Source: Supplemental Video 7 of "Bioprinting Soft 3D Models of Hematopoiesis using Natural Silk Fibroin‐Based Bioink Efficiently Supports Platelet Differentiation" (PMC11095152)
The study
The authors mix human blood stem and progenitor cells into a soft, transparent bioink of silk fibroin, gelatin and alginate, 3D print it, and culture the cells with thrombopoietin to differentiate them into megakaryocytes, the cells that make platelets.

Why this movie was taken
It belongs to a group (Videos 5 to 7) of live volumetric imaging of samples in the last phase of differentiation, filmed by confocal microscopy through a glass-bottomed holder. One panel, 121 frames, black background. The colours (purple, red, orange, yellow to white) look like an intensity scale for a single fluorescent signal, but no key is given. The label is not stated for this file; the related figure uses anti-CD61, a megakaryocyte and platelet surface marker, and membrane and cholesterol dyes were also used live. The exact cell source (probably primary human cells, healthy donor), frame interval, duration and scale are not given. No clock or scale bar is visible in the first and last frames.

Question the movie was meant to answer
How do the shape and size of a megakaryocyte inside the bioink behave over time late in differentiation?

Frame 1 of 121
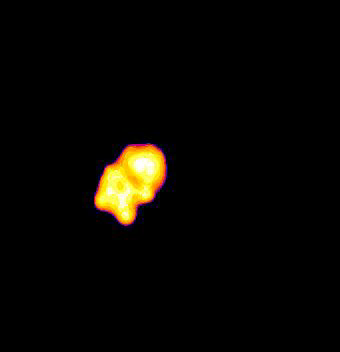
Megakaryocytes, the giant polyploid cells of the bone marrow, make platelets. Driven by thrombopoietin, they replicate DNA without dividing and build a large internal membrane reserve, the demarcation membrane system. In other work, mature cells spend that reserve on proplatelets, long shafts pushed out by sliding microtubules while actomyosin and the surrounding matrix restrain or permit the extension. Here, blood progenitors have matured inside a soft silk, gelatin and alginate gel, and the movie asks whether a late-stage cell in that three-dimensional setting keeps its form and size or remodels.

At the start the cell, if it is a single one, is already polarised and lobed rather than spherical. A large rounded lobe, with the strongest signal inside it, adjoins an angular region that sends out short, blunt protrusions on the side away from it. A dimmer furrow separates the two, so a pair of touching cells remains possible. The label is not stated; signal throughout the body would suit a surface marker such as CD61 or a membrane dye seen in projection, so the bright interior may be stacked or folded membrane, and cannot be assigned to the nucleus. No thin, beaded shafts are visible, so the blunt lobes are probably actin-driven protrusions or early extensions, which later frames should help distinguish.

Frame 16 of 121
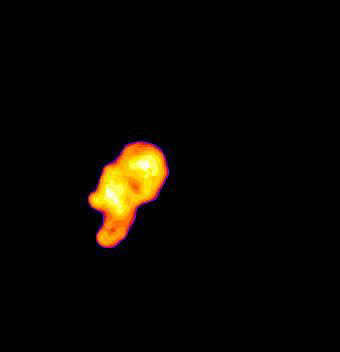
The cell is extending one of its blunt lobes into a thick, finger-like process while the rest of the body stays in place, so this is local remodelling rather than migration so far. The process grows from the angular region, hesitates early, then advances steadily until it is about twice its starting length, its rounded tip curving to one side. It is dimmer than the body, as expected if a thinner process holds less stacked membrane; the reserve in the body probably supplies its surface, though the frames do not show that transfer. Beside it, the neighbouring corner has rounded into a small knob with a narrower base.

The broad, unbeaded shape fits an actin- or pressure-driven protrusion, or the thick first stage of a proplatelet. In other work, megakaryocytes in living marrow also push out such wide processes. The gel evidently yields or has room here. The rounded lobe barely changes and the furrow persists, so two touching cells, only one of them active, remains possible.

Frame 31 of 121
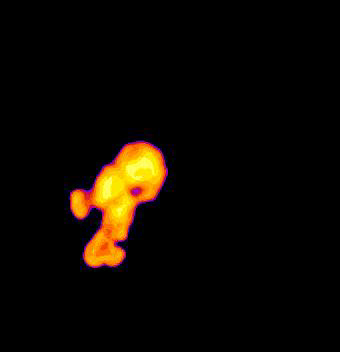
The cell now spends its effort on shaping the ends of its processes. The main process advances quickly at first, then nearly stops as its tip broadens and forks into two rounded lobes, which persist. The side knob briefly flattens into the body, then pushes out again on a narrow, dim neck, its end swelling and elongating across the neck's axis. Both tips may be spreading sideways against stiffer gel, though the gel is unseen.

Lasting swellings on a thinner neck fit early proplatelets somewhat better than transient blebs. In other work, proplatelets branch through actin-dependent bending of their shafts; here the fork arises from a bud beside the tip, so actin- or pressure-driven budding remains likely.

The body's brightest signal weakens while signal gathers at the base of the main process, consistent with membrane moving outward, though bleaching or a focus change could contribute. The furrow deepens locally into a dark pocket, either a gap between lobes or cells, or a label-poor compartment.

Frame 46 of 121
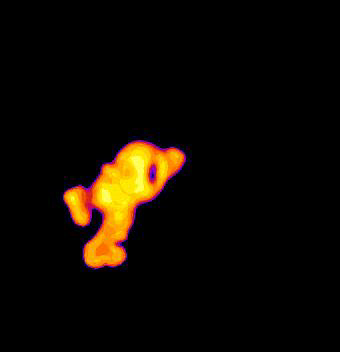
The rounded lobe, quiet until now, has joined the remodelling: it pushes out a blunt bud on the side away from the older processes. The bud appears abruptly after a period of little outline change, lengthens within a few frames, and then holds while its base gradually broadens. Its fast onset and rounded tip fit local cortical weakening and pressure-driven blebbing, though it has not retracted, so an early actin- or microtubule-supported process remains possible. Its outline flickers slightly from frame to frame together with that of the whole cell, so small changes in its neck should not be read as constriction.

The older processes have stabilised: the forked one holds its shape, and the side knob lengthens only modestly on its dim neck. This persistence argues against short-lived blebs there.

The dark pocket shifts from the furrow toward the new bud, vanishes while another opens at the far edge of the lobe, then one reappears beside the bud. That weakens my earlier reading of it as a fixed gap between lobes or cells. Moving vacuoles, membrane folds or changing gaps between surface lobes could explain it. The furrow is also less distinct, making one continuous cell somewhat likelier, but not proven.

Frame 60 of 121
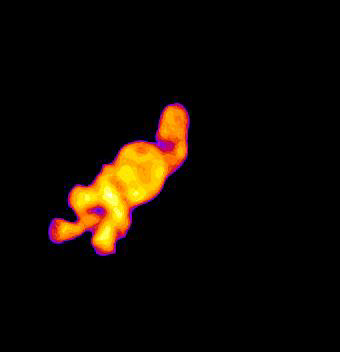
The cell pulls in an older process and then pushes out at both poles. The forked process sends out a brief pointed extension, then its tip rounds up on a dim link, and the fork is lost, leaving a short, blunt stump. A bright spot appears in the stump and in the side knob, as expected if actomyosin contraction gathers membrane into a thicker mass. The stump is not spent: a few frames later it regrows into a hooked finger reaching about as far out as before, then shortens again. My earlier view that these older processes had stabilised was wrong.

The rounded lobe's bud grows slowly during the withdrawal, then elongates quickly into a thick, bent shaft, even while the stump regrows. That sustained growth argues against a simple bleb and favours cytoskeletal support, probably actin or microtubules. The segmented volume of this cell, plotted in the companion Video 6, falls by about a seventh as the fork is lost and then passes its earlier peak, so material is not simply passed between poles within the outline.

The side knob hangs briefly on a very dim link and carries a round bead, resembling a proplatelet swelling, but the bead soon disappears and the knob reshapes; a finger then extends beyond it. Retraction is likelier than shedding, though a tip too dim or deep to be imaged would look the same. The opening beside the knob may be a loop between touching processes or overlap in projection. The body stays anchored.

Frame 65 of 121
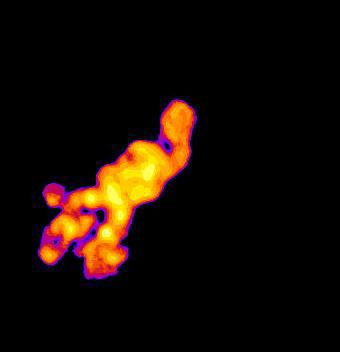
The cell's angular pole breaks into a burst of fine branching, while its body stays in place. One short process first sends out a bead on a very thin strand, then quickly broadens into a ragged end that also grows a slender side branch with a swollen tip. That branch lasts a couple of frames, then shortens into a lobe. The neighbouring short process regrows and ends in a rounded bulb, and the finger bends and appears to join it, although overlap in projection could look the same.

These thin, swollen-tipped strands are the most proplatelet-like forms so far, but they are too brief to suggest a stable microtubule shaft. Rapid actin-driven protrusion and retraction remains likely. The bead merges with the advancing edge, and a separate speck soon vanishes, so neither shows platelet release. A bright constriction persists at the ragged process's neck, perhaps gathered membrane.

The opposite shaft lasts and slightly enlarges. Beside it, the rounded lobe becomes angular and the furrow fades, favouring a single cell. A dark pocket in the lobe opens and shrinks, as a vacuole or fold might.

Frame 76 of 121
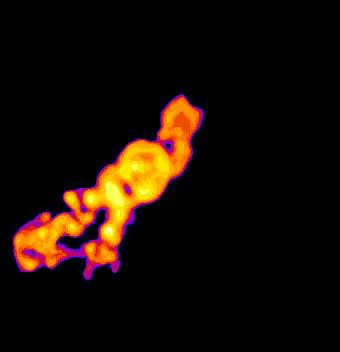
The cell is pushing its angular pole outward into a broad, remote terminal mass, now carried on a bent chain of swellings and narrower links, its most proplatelet-like architecture so far. The process tip first opens into a ring, which quickly fills into a wide lobe; that lobe then moves farther from the body. In other work, microtubule bundles loop inside proplatelet tips, but a ring this short-lived could equally be a vacuole or curled membrane closing over. The lobe's irregular, changing edge still suggests actin-driven spreading.

A thin bridge to the neighbouring process persists as the space around it widens, probably a stretched membrane connection. That neighbour shrinks and leaves two short, lasting spikes, like retraction fibres or new filopodia, while the bulb above narrows into a small club. No fragment is clearly released.

At the other pole, the shaft persists and its tip becomes angular. The rounded lobe becomes round again and a dark slit opens along the original furrow, so my recent leaning toward a single cell was premature.

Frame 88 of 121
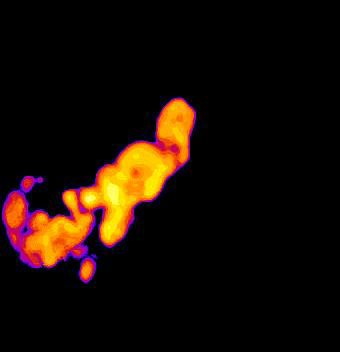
The cell's angular pole is reorganising its outer membrane network. The bridge between the two processes thins and snaps. In the next frame the neighbour loses its ragged end and spikes and is left as a smooth, blunt finger, while the strand on the remote mass becomes longer and lies where part of the ragged end had been. That fits the end parting from the finger at its bright constriction and staying with the mass, although rapid retraction with a new strand would look similar in projection.

The mass opens a large loop with a thin, beaded rim, which lasts several frames and then collapses into a dim strip along the same edge. In other work, proplatelets form microtubule loops, but an actin-rimmed or stretched membrane loop would look similar. The mass then thickens and absorbs the chain of swellings, so that proplatelet-like architecture was transient.

The dim strip drops out of view for one frame, and an oval body with small beads then stands in its place. The oval therefore probably condensed from the collapsed loop rather than arriving from elsewhere; the one-frame gap and sudden return coincide with a step in the background level of the companion Video 6, so they may reflect the display's cut-off. Another oval lies nearby, linked to the mass only by dim specks. Either could be a platelet precursor or shed debris, and no release is seen.

The opposite shaft rounds at its end while its base dims and narrows, as in a swelling on a neck. The furrow's slit closes, leaving the cell count unresolved.

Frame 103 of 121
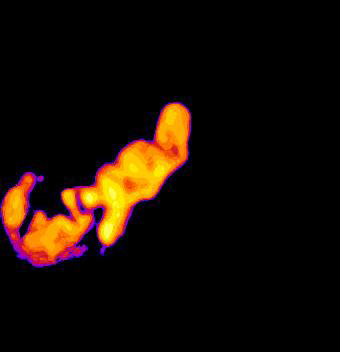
The cell has passed from rapid remodelling into a slower phase, holding its remote mass while consolidating one outlying branch. The oval body at the mass's edge stays joined by a narrow stalk as a clear gap opens beside it. It brightens and enlarges slightly early on, and its link to the bead beyond thickens by the end. A lasting chain of swelling, link and bead favours a proplatelet-like branch over debris.

The other oval, apparently separate, has neither been released nor withdrawn: it blinks out and returns several times at the same place with nearly the same size and brightness, and dim specks sometimes bridge the space to the cell. A stationary body shown only when its faint links pass the display's cut-off fits this better than drift or retraction. It could be a swelling tethered by a very thin strand or a particle held in the gel. A dim fringe along the mass's outer edge is probably thin, spreading membrane, and the blunt finger gains a small tip spike.

The opposite shaft shortens slightly and its dim base partly fills, so its neck is not progressing toward severing. The pocket near the furrow deepens, then fades, again behaving like a vacuole or fold.

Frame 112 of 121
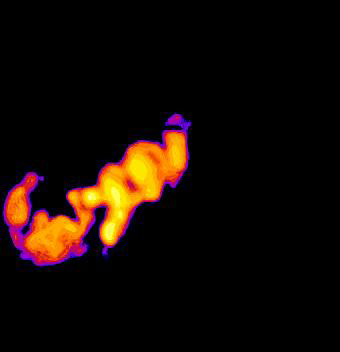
The cell abruptly withdraws the shaft at its rounded pole, so the slower phase I described was only a pause. The shaft holds its length while the dark region at its base shifts, then shortens over two frames and collapses in the next into a compact lobe with a new side bulge. Fast actomyosin contraction after loss of internal support would fit, although the shaft could also have tilted in depth. As it shortens, the bright core of the adjoining lobe, which had faded, recovers, consistent with some membrane returning to the body. Yet the segmented volume of the cell in the companion Video 6 drops by about a tenth over these frames, so part of the shaft has left the detected outline or been compacted.

The stump now appears to be re-extending, with a dim patch beyond it. That straight-edged gap probably reflects movement during the scan, so I would not call it severing.

At the other pole, the cleft between the small club and bright bulb closes, while the remote mass and its oval branch persist. The separate oval returns beside the mass for one frame, at the same place as before, so it is a stationary body flickering across the display's cut-off rather than a freely moving particle. The furrow pocket deepens again.

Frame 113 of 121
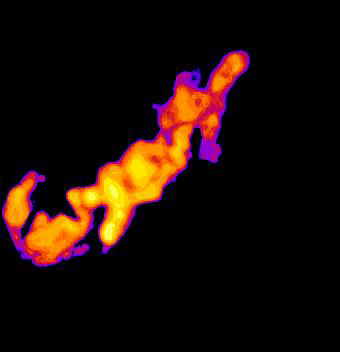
A large structure becomes part of the cell's outline at the rounded pole within a single frame. The stump narrows into a bent neck leading to a broad, dim, lobed mass, from which a thick finger points outward and a shorter arm turns back toward the body. The segmented volume in the companion Video 6 jumps by about a third, while the main body neither shrinks nor dims, so outflow of the cell's own stored membrane is unlikely to supply it all. Growth by steady microtubule sliding is also unlikely, since the earlier processes took many frames.

A neighbouring cell or fragment touching the stump, or a process swinging in from another depth, is likelier, and a dark seam between the neck and the mass fits contact. Such material could already have been close by: the display shows only the segmented object, and the flickering oval suggests that outlying pieces are drawn when a link to the cell is detected. Straight edges and fine stripes still suggest the mass was moving during the scan, so its exact shape is uncertain. Movement or contact at this pole also makes my contraction reading of the shaft's collapse less secure.

The opposite pole barely changes, so the event is local.

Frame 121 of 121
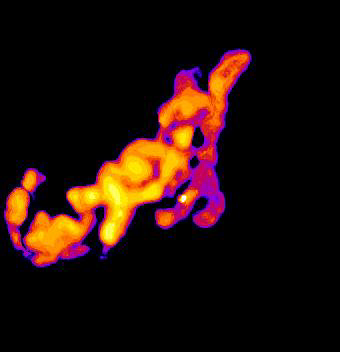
The cell's outline ends the movie joined to a branched network at its rounded pole. A dim, two-armed piece appears beside the body within one frame, at first separated from the short arm by a gap. Over the following frames it brightens, its arms smooth and gain rounded ends, and it joins the arm and apparently the body, enclosing small holes. Swollen-tipped, curved arms resemble proplatelets, but the piece's abrupt, initially detached arrival strengthens the view that nearby material, perhaps from a neighbouring cell or another depth, has come into contact. Later fusion or mere overlap in projection are both possible.

A forked branch on a very thin strand also appears suddenly, holds almost unchanged for four frames and vanishes in one. Losing the faint strand from the segmented outline would remove the whole branch at once, so this shows neither retraction nor severing. A compact, intense spot appears late in one arm, perhaps condensed membrane or a trapped particle.

At the opposite pole, the oval branch and its bead become more sharply constricted, as in a proplatelet chain. The body stays anchored while the outline becomes far more branched; its segmented volume in the companion Video 6 ends at more than three times the starting value, including these late additions. Platelet release is never confirmed.

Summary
Megakaryocytes store membrane internally and, in other work, spend it on proplatelets driven by microtubule sliding, or on wide protrusions fed by membrane fusion without microtubule bundles [PMC6211653]. Here a late-stage megakaryocyte, or possibly two touching cells, keeps its body in place while repeatedly rebuilding its edges. At frame 1 it is compact and lobed. By frame 31 its angular pole has extended a thick process that forks, and a side knob has acquired a neck. The rounded pole buds by frame 46. Around frames 52 to 57 the forked process withdraws; it then regrows while the bud lengthens into a shaft by 60. Frames 61 to 88 bring fast branching, a remote mass on a short-lived chain of swellings, a bridge that snaps and a loop that collapses, probably into an oval branch. Remodelling slows towards frame 103. The shaft collapses by frame 109, and at 113 a large lobed mass joins the outline within one frame. More follows by 121, probably nearby material making contact or entering from another depth. Actin, microtubules and membrane transfer were not imaged, so the mechanisms are inferred.

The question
Shape changes continuously: a compact, lobed form (frame 1) becomes forked and budded (46), spans two extended poles (76), slows (103), and ends highly branched (121). Individual extensions form, retract and re-form, while the body hardly moves. Size is followed in the companion Video 6, which plots the segmented volume of the same cell: about 48,000 volume units at the start, 78,000 at frame 50, a dip to 67,000, a steep rise to about 105,000 by 65, roughly 110,000 to 118,000 through most of frames 75 to 106, a fall to 100,000, and 158,000 at the end. Projected area grows about threefold by 103 and nearly fivefold by 121, mostly through processes; the body keeps its starting width. Growth up to about frame 80 is well supported, although a segmented volume includes blur and spread-out membrane and need not equal cytoplasmic growth. The outline is a segmentation mask, so the late jumps may be neighbouring material being included. Without scale, frame interval or a confirmed cell count, absolute size and speed stay unknown. Platelet release is not shown.

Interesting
1. The forked process withdraws before the opposite shaft takes off, and its stump regrows while the shaft is still lengthening (frames 52 to 60). That order argues against simple competition between poles, since both extend together and the total segmented volume first falls, then rises. Confidence is moderate for the order, low for the cause, since this is one exchange. Volume measurements per pole across many cells, with a photoconvertible membrane label, would test for transfer.

2. A loop of membrane (frames 79 to 84) collapses, and an oval swelling and bead then persist in its place from frame 88 and become more constricted by 121, while neighbouring processes change. This could be a stabilised, proplatelet-like branch. Persistence is clear; origin and identity are moderately uncertain. Live tubulin imaging, β1-tubulin staining and microtubule disruption would test it.

3. Outlying pieces switch on and off. One oval beside the mass blinks repeatedly at a fixed place (frames 88 to 106), a forked branch is present only from 114 to 117, and large pieces appear at the rounded pole within single frames (113 and 114). The blinking oval shows that sudden appearance or loss here need not mean growth, release or retraction; the large pieces could be a neighbour or fragment making contact, or a process swinging into depth. Unmasked stacks of the same frames would show what was already there, and mixed cells with two membrane labels would separate arrival, overlap and fusion.

